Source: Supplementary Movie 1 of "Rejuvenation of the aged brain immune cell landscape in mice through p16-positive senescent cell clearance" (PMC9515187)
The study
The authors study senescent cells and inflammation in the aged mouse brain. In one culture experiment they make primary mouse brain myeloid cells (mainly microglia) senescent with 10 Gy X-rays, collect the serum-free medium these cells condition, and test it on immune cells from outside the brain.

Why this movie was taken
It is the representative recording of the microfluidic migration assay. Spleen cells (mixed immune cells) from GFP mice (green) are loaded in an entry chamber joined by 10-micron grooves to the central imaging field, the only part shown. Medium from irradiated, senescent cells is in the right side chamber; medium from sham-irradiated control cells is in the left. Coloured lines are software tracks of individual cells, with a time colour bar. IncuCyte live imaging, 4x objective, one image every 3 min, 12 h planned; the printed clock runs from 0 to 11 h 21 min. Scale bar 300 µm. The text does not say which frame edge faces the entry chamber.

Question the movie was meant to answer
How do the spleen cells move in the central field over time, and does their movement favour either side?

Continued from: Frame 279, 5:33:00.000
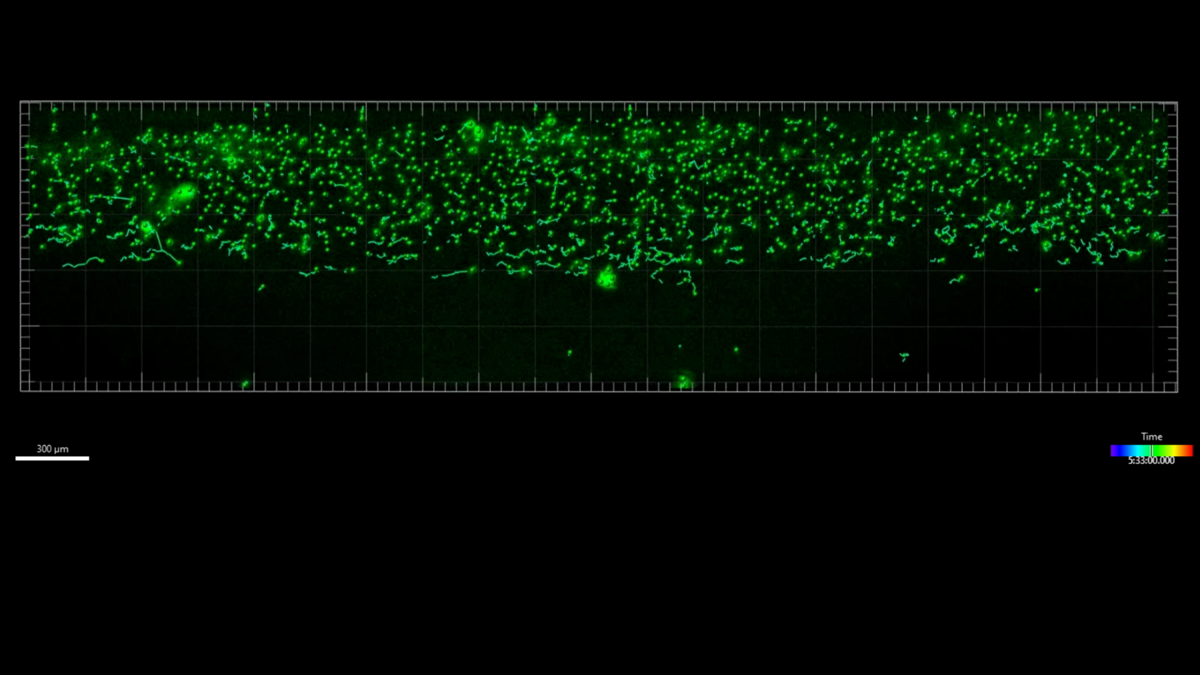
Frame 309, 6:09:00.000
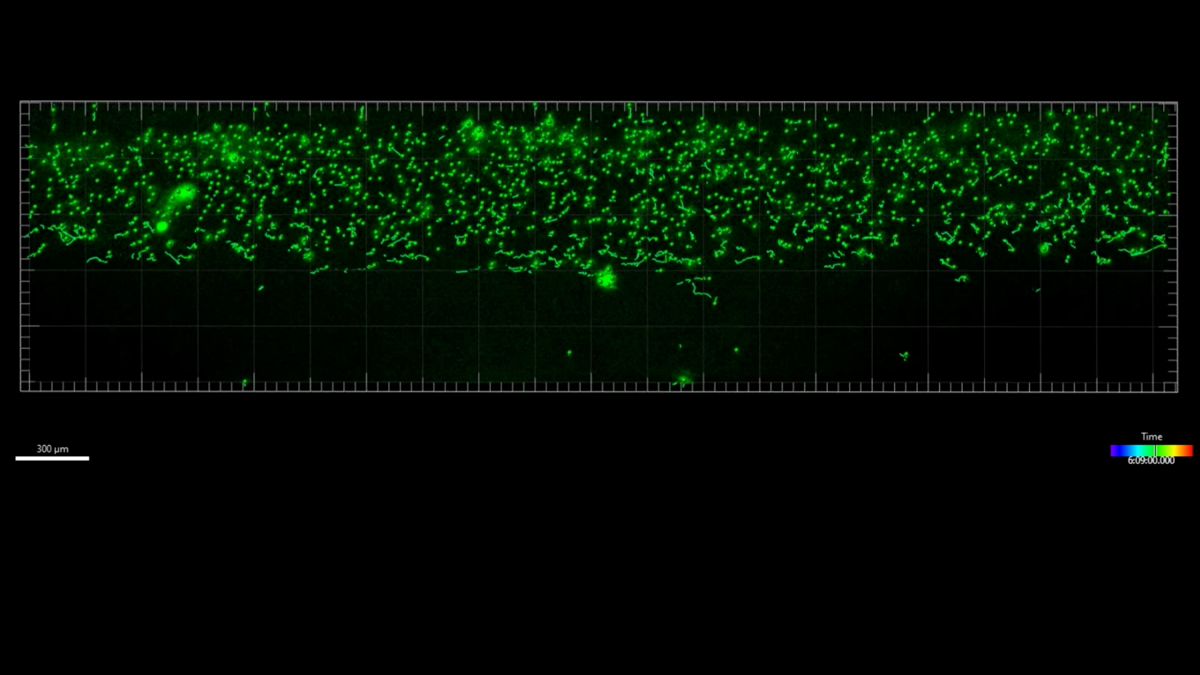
Near the control-medium end, some responsive spleen cells slow, while others keep crawling toward the senescent medium. The previously persistent margin cell gains only about 20 µm by 5:51, then stops. Its diagonally moving neighbour pauses, then apparently shifts about 45 µm rightward between 5:57 and 6:03. Such pauses probably reflect a front losing and rebuilding actin polarity under a weak cue, not loss of the gradient.

The cell beyond the clump at mid-margin, which had been heading outward, turns and gains about 85 µm rightward and 30–40 µm outward. It is therefore biased by the cue, but not held to it.

A small bright aggregate beside the large left-hand clump stays put until 5:57, then compacts and shifts about 60 µm rightward by 6:09. It may be cells crawling together, or a loosened clump drifting, so this aggregate at least is not fixed in place. The large clumps and opposite-half cells remain still, which rules out movement of the whole field, but they may simply be stuck down, so a weak current acting on loose pieces remains possible. No accumulation on the right is evident.

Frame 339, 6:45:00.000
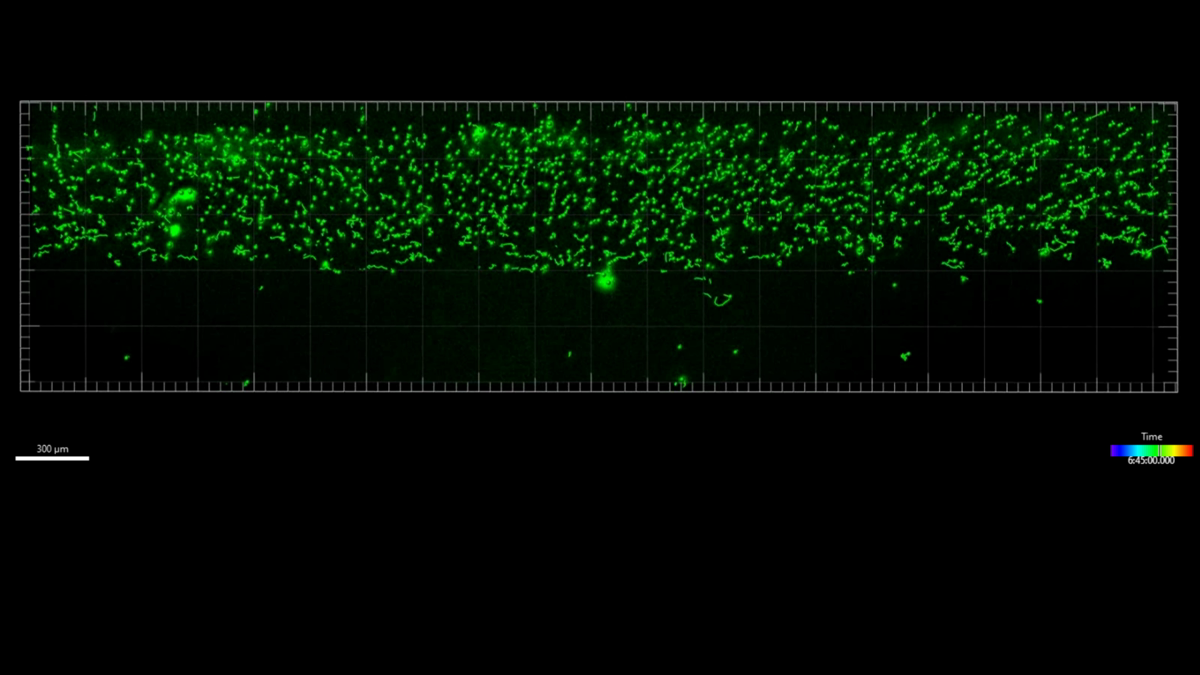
Two small aggregates in the left third now move toward the senescent medium, so some clustered cells are probably mobile. The one beside the large left clump gains another 50 µm or so rightward in 36 min, with back-steps, as the hazy bridge to the clump thins. A second, at the margin farther right, shifts about 60–70 µm rightward and outward. Single cells nearby, including one just outside the band, barely move. Motile cells may be pulling their neighbours along, but loosely attached clusters could also yield to a weak current.

The outlying cell beyond the mid-margin clump advances, then hooks back toward the band by 6:45, so its rightward polarity was not fixed.

Between 6:24 and 6:48 many interior cells gain short, similarly slanted tracks, most obviously on the right. They are not responding: the band's image alternately stretches and shrinks along its length, moving cells at its two ends in opposite directions and then back, while opposite-half cells hardly shift. Net interior movement stays near zero. No accumulation on the right is evident.

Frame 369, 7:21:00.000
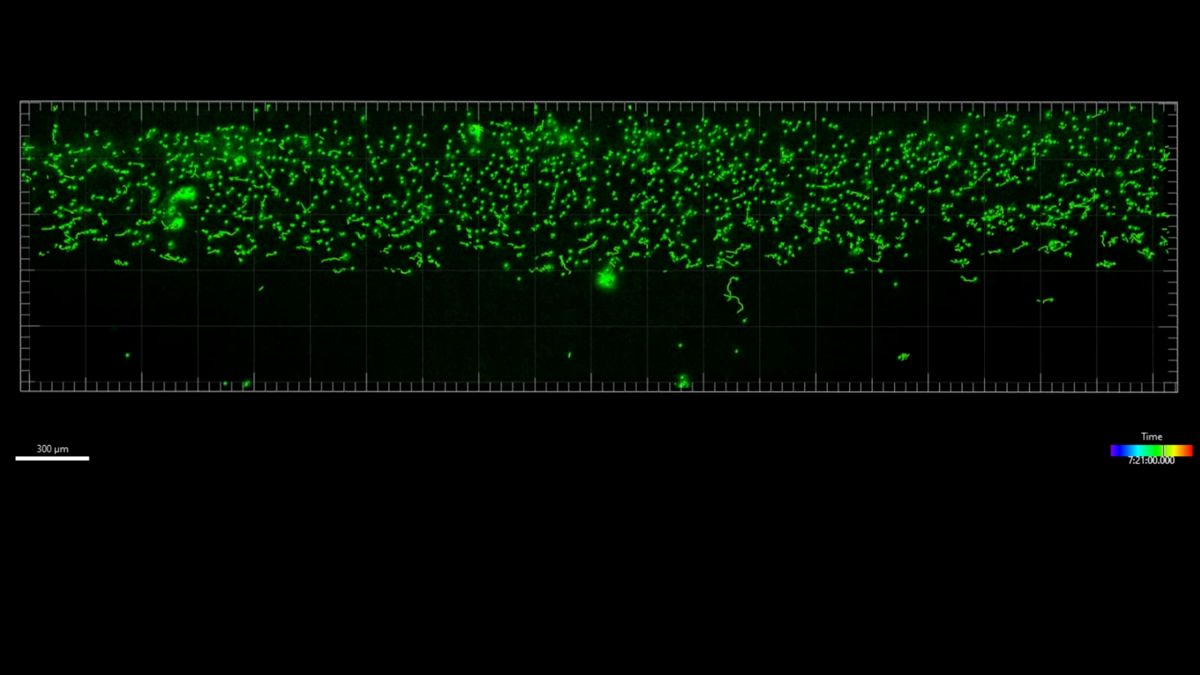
Spleen cells at the open margin keep biasing their crawling toward the senescent medium, and a dormant one joins them. The outlying cell near the right end, idle until about 7:09, moves roughly 50 µm rightward in 12 min (about 4 µm/min). A margin cell below the large left clump gains about 60 µm over the interval. Such a delayed start suggests a resting cell that has only now polarised, while the cell just outside the band on the left still does not move.

The aggregates diverge. The margin one advances about 80 µm rightward and slightly back into the band, fastest at 6:57–7:03. The one beside the clump stalls, so its earlier run was not sustained migration. Beyond the mid-margin clump, the outlier's path runs mainly across the chamber, but it branches, so two cells may be confused.

Most of the slanted right-hand interior tracks fade without lengthening, supporting brief drift or linking errors rather than recruitment. No accumulation on the right is evident.

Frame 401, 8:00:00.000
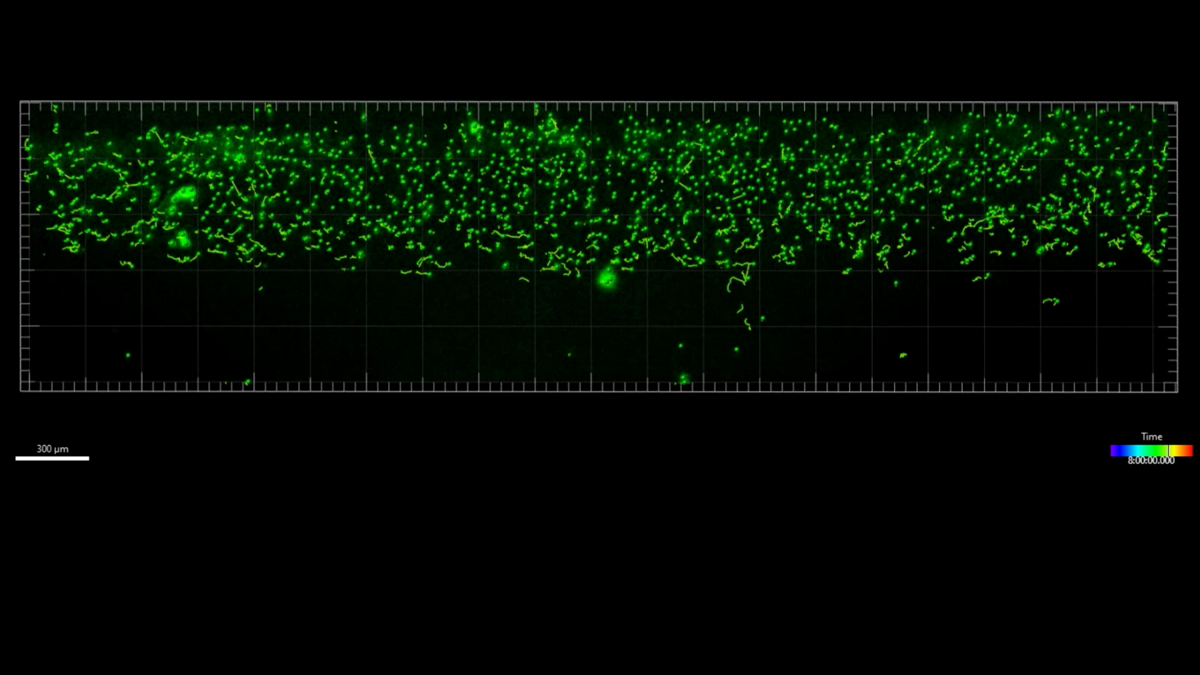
Cells in the large left-hand clump are probably loosening from one another. Its lower lobe first shifts about 50 µm toward the control medium by 7:33–7:39, then moves back and outward, gaining roughly 70 µm rightward by 8:00 as its bridge to the nearly fixed upper lobe breaks. Motile cells tugging on weak contacts could do this, as could a loosely tethered mass swinging passively. The reversal argues against steady one-way flow, but it also means the clump is no clean readout of chemotaxis, and its size no longer guarantees firm attachment.

Single cells still show the bias, modestly. The margin cell below the clump gains about 45 µm rightward (just over 1 µm/min), and the long-idle cell outside the band edges about 25 µm the same way, mostly late. The recently awakened outlier near the right end adds only about 25 µm, so its polarisation was short-lived.

Straight interior paths near the clump appear abruptly around 7:39 and barely lengthen, suggesting linking errors. No accumulation on the right is evident.

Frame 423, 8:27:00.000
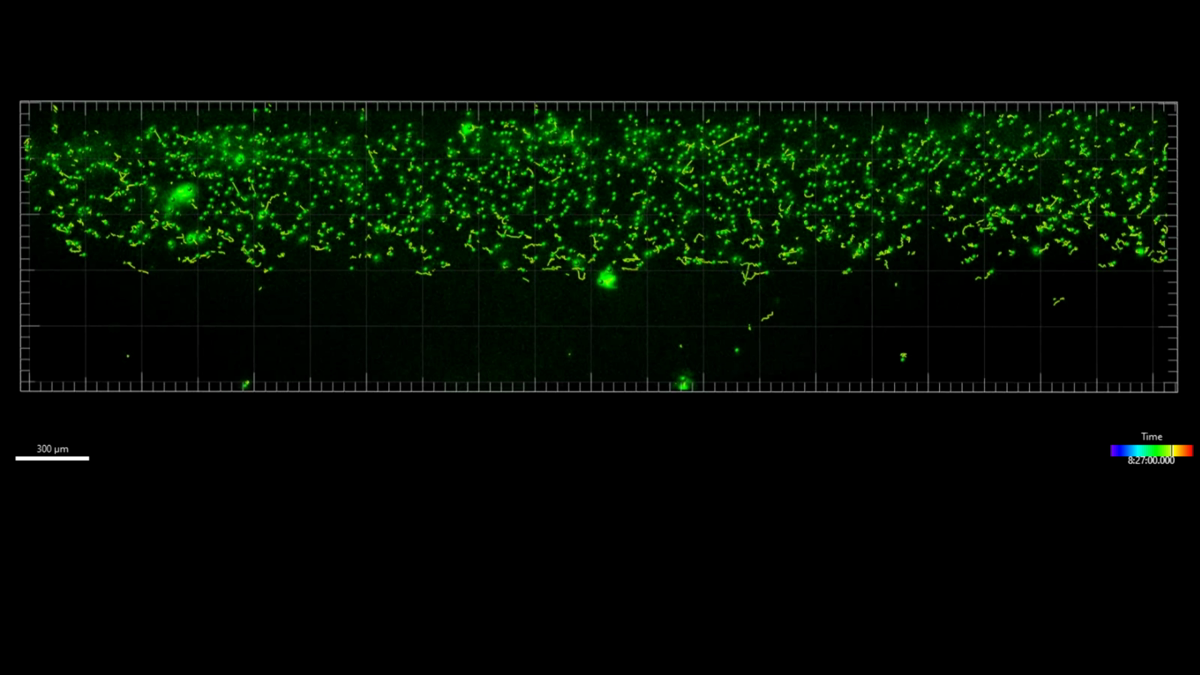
The lower part of the large left-hand clump is now coming apart, as expected if its cell contacts were failing. It stays near its 8:00 position until about 8:12, shifts roughly 50 µm toward the senescent medium by 8:18–8:24, and by 8:27 has spread into dimmer pieces, with a fragment left behind. Motile cells escaping could do this, but so could passive break-up. A clump at the band's inner edge slips about 30 µm toward the control medium late on, so clumps still share no common direction.

Few single cells move, but those that do lean toward the senescent medium. The formerly idle cell outside the band near the control end now polarises in earnest: it gains about 75 µm rightward and 35 µm outward by 8:18–8:21 (roughly 4 µm/min), then dims and loses its marker, so it may have detached or left focus. A previously quiet outlier just right of mid-field moves about 45 µm rightward and slightly back toward the band, under 2 µm/min on average. About one margin cell in ten moves more than 20 µm in half an hour.

Right-hand interior tracks multiply by 8:27 as the image stretches and focus softens, so this is jitter rather than recruitment. The opposite-half cells stay put, and no accumulation on the right is evident.

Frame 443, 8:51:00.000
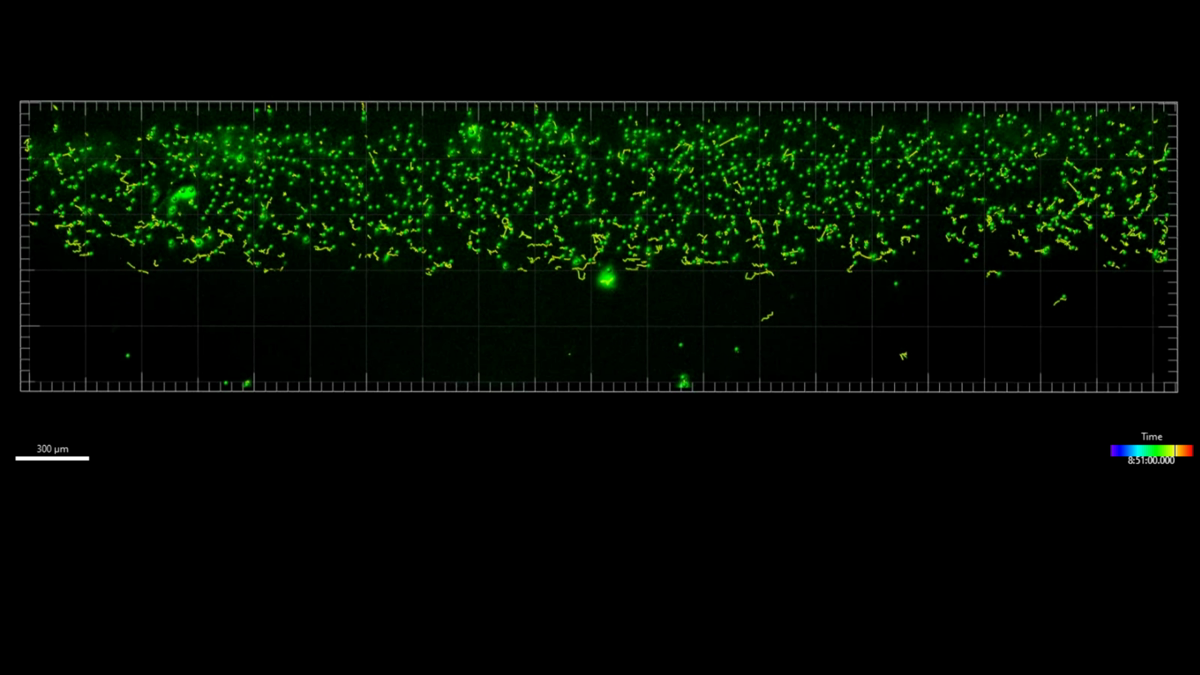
The broken-up part of the large left-hand clump does not reassemble, so its cells have probably lost contact for good. Sharper focus still shows separate pieces: one fragment stays put, the brighter one fades to a single compact body and shifts only about 20–30 µm, rightward and outward, and the upper lobe holds its place. The sudden spread therefore ended quickly, more like a release of weak adhesion than coordinated migration.

Single-cell migration is near its weakest. One margin cell left of centre gains about 40 µm rightward, and few others gain even 25 µm; the cell below the clump barely advances, and several right-half outliers stay put. Of the cells outside the band on the left, the one that crawled outward earlier does not reappear, and a long-motionless one stays fixed until its marker vanishes late in the interval. Weaker signalling, a flattened gradient, fatigue or ordinary pauses could explain the quiet.

The dense right-hand interior tracks persist, but the cells under them make no net progress, so this is not recruitment. A cell appearing late along the far edge could have entered or come into focus. No accumulation on the right is evident.

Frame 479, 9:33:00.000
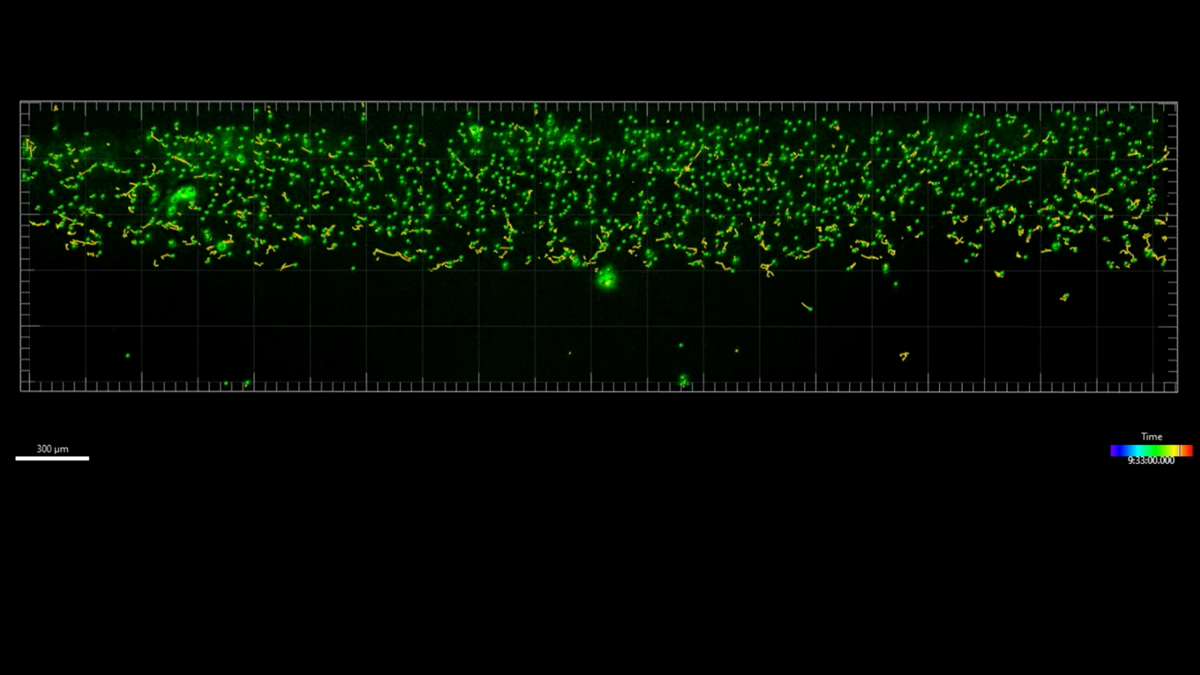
Migration is now at its lowest ebb, with only about one margin cell in ten moving more than 20 µm in half an hour, yet those that move still go toward the senescent medium. A clear example is a piece of the broken left-hand clump. Its brighter body shifts about 30 µm rightward by 8:57, holds for half an hour, then gains roughly 45 µm between 9:27 and 9:33, leaving a second body behind. The neighbouring fragment and upper lobe do not move, so motile cells may be pulling free, although passive detachment could also produce a sudden step.

Just right of mid-field, a dim outlier takes a diagonal course, about 65 µm rightward and 50 µm outward. It may be the earlier outlier, whose track expires. Left of centre, a margin track lengthens along the band's edge, consistent with persistent crawling. The right-end outlier and opposite-half cells stay essentially put.

Many right-hand interior tracks disappear by 9:33, about an hour after they multiplied, as expected if they recorded image jitter rather than recruitment. No accumulation on the right is evident.

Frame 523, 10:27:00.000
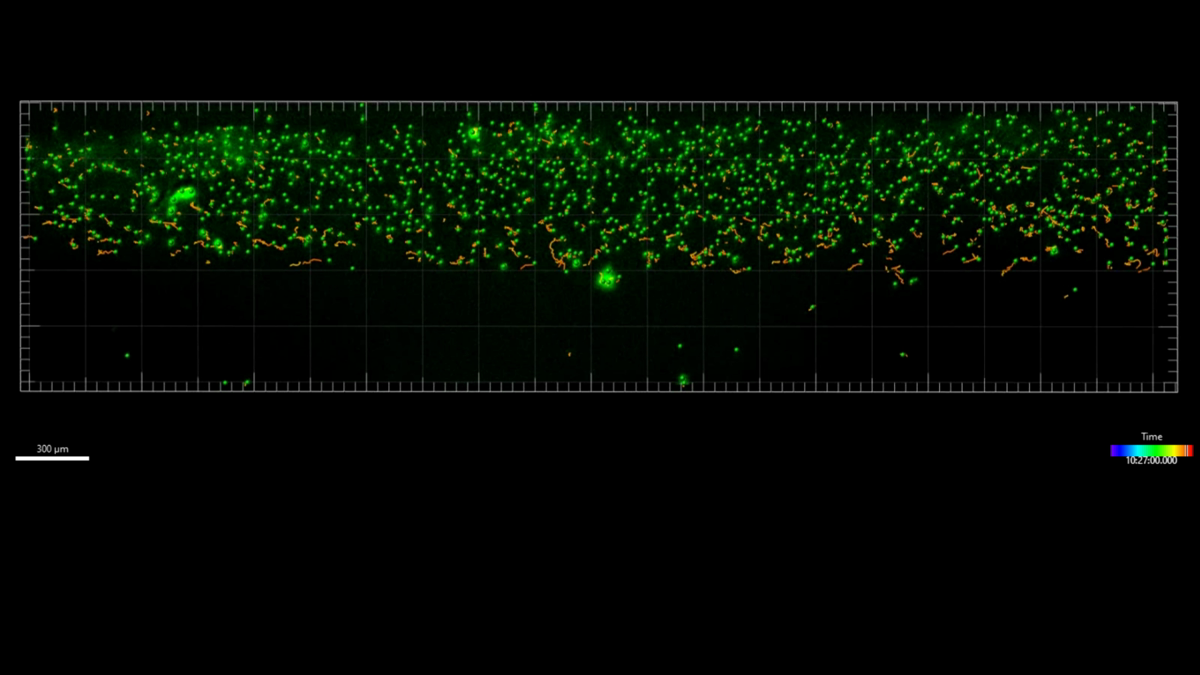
Spleen cells along the open margin become more active again after about 10:00, and they still head toward the senescent medium. In the half hour from then about a quarter of followed margin cells move more than 20 µm, almost all rightward, up from well under a tenth just before. The rise occurs at both ends as well as mid-field. What revives them is unknown; renewed polarity, recovered receptors or a fresh fluid disturbance are all possible.

An outlier just beyond the band's edge near the right end gains about 75 µm rightward over the interval while curving some 55 µm back into the band, fastest at about 10:03–10:18. A farther outlier, long still, shifts about 45 µm the same way around 10:09–10:18. A brighter body instead leaves the band, moving rightward and outward. At the control-medium end, a margin cell gains about 60 µm rightward after 10:00, and another left of centre gains about 100 µm over the interval. Such starts suggest resting cells that rebuild a polarised actin front.

The dim mid-field outlier stops, and the pieces of the broken clump hold position; their temporary swelling is defocus. Interior cells make no net progress. Opposite-half cells stay put, and no clear accumulation on the right is evident.

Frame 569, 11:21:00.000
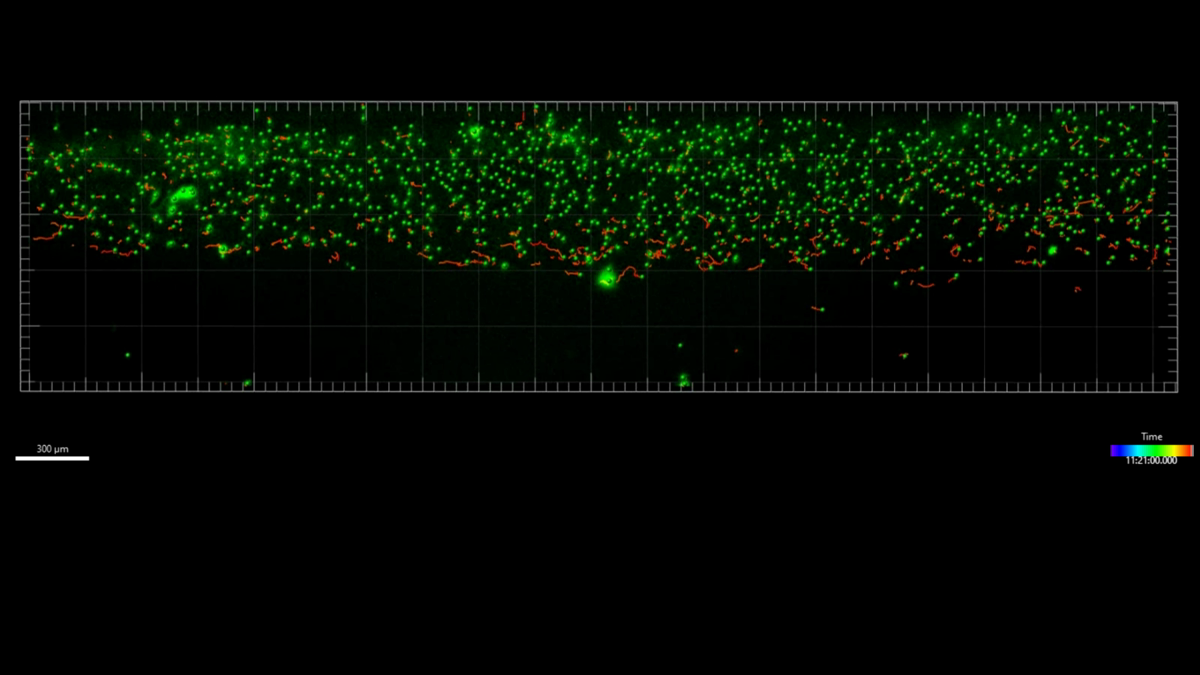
By the end of the movie, about a third of the margin spleen cells are crawling again, almost all toward the senescent medium, so polarity can be renewed after more than eleven hours. The bright outlier that left the band on the right gains about 170–180 µm rightward in 54 min (just over 3 µm/min), though its track breaks. Farther left, an outlier creeps about 30–40 µm the same way. Long paths also lie along the margin before the central clump and near the control-medium end, while interior cells make no net progress. The left clump and opposite-half cells hold position, which excludes movement of the whole field but not a weak current over loosely attached cells.

Overall, motile margin cells favour the senescent-medium side very consistently, in stop-and-go bouts, as expected if secreted chemoattractants bias actin-driven crawling. Interior cells respond little, perhaps because they are crowded, resting, or lack suitable receptors. The outer rows end up thinner at the control end than at the senescent end, but the right never exceeds its earlier numbers, so this is not clear accumulation. This movie shows neither the gradient nor the responsible factor. A recording with the media swapped, and one with the same medium on both sides, would help exclude flow and chamber asymmetry.

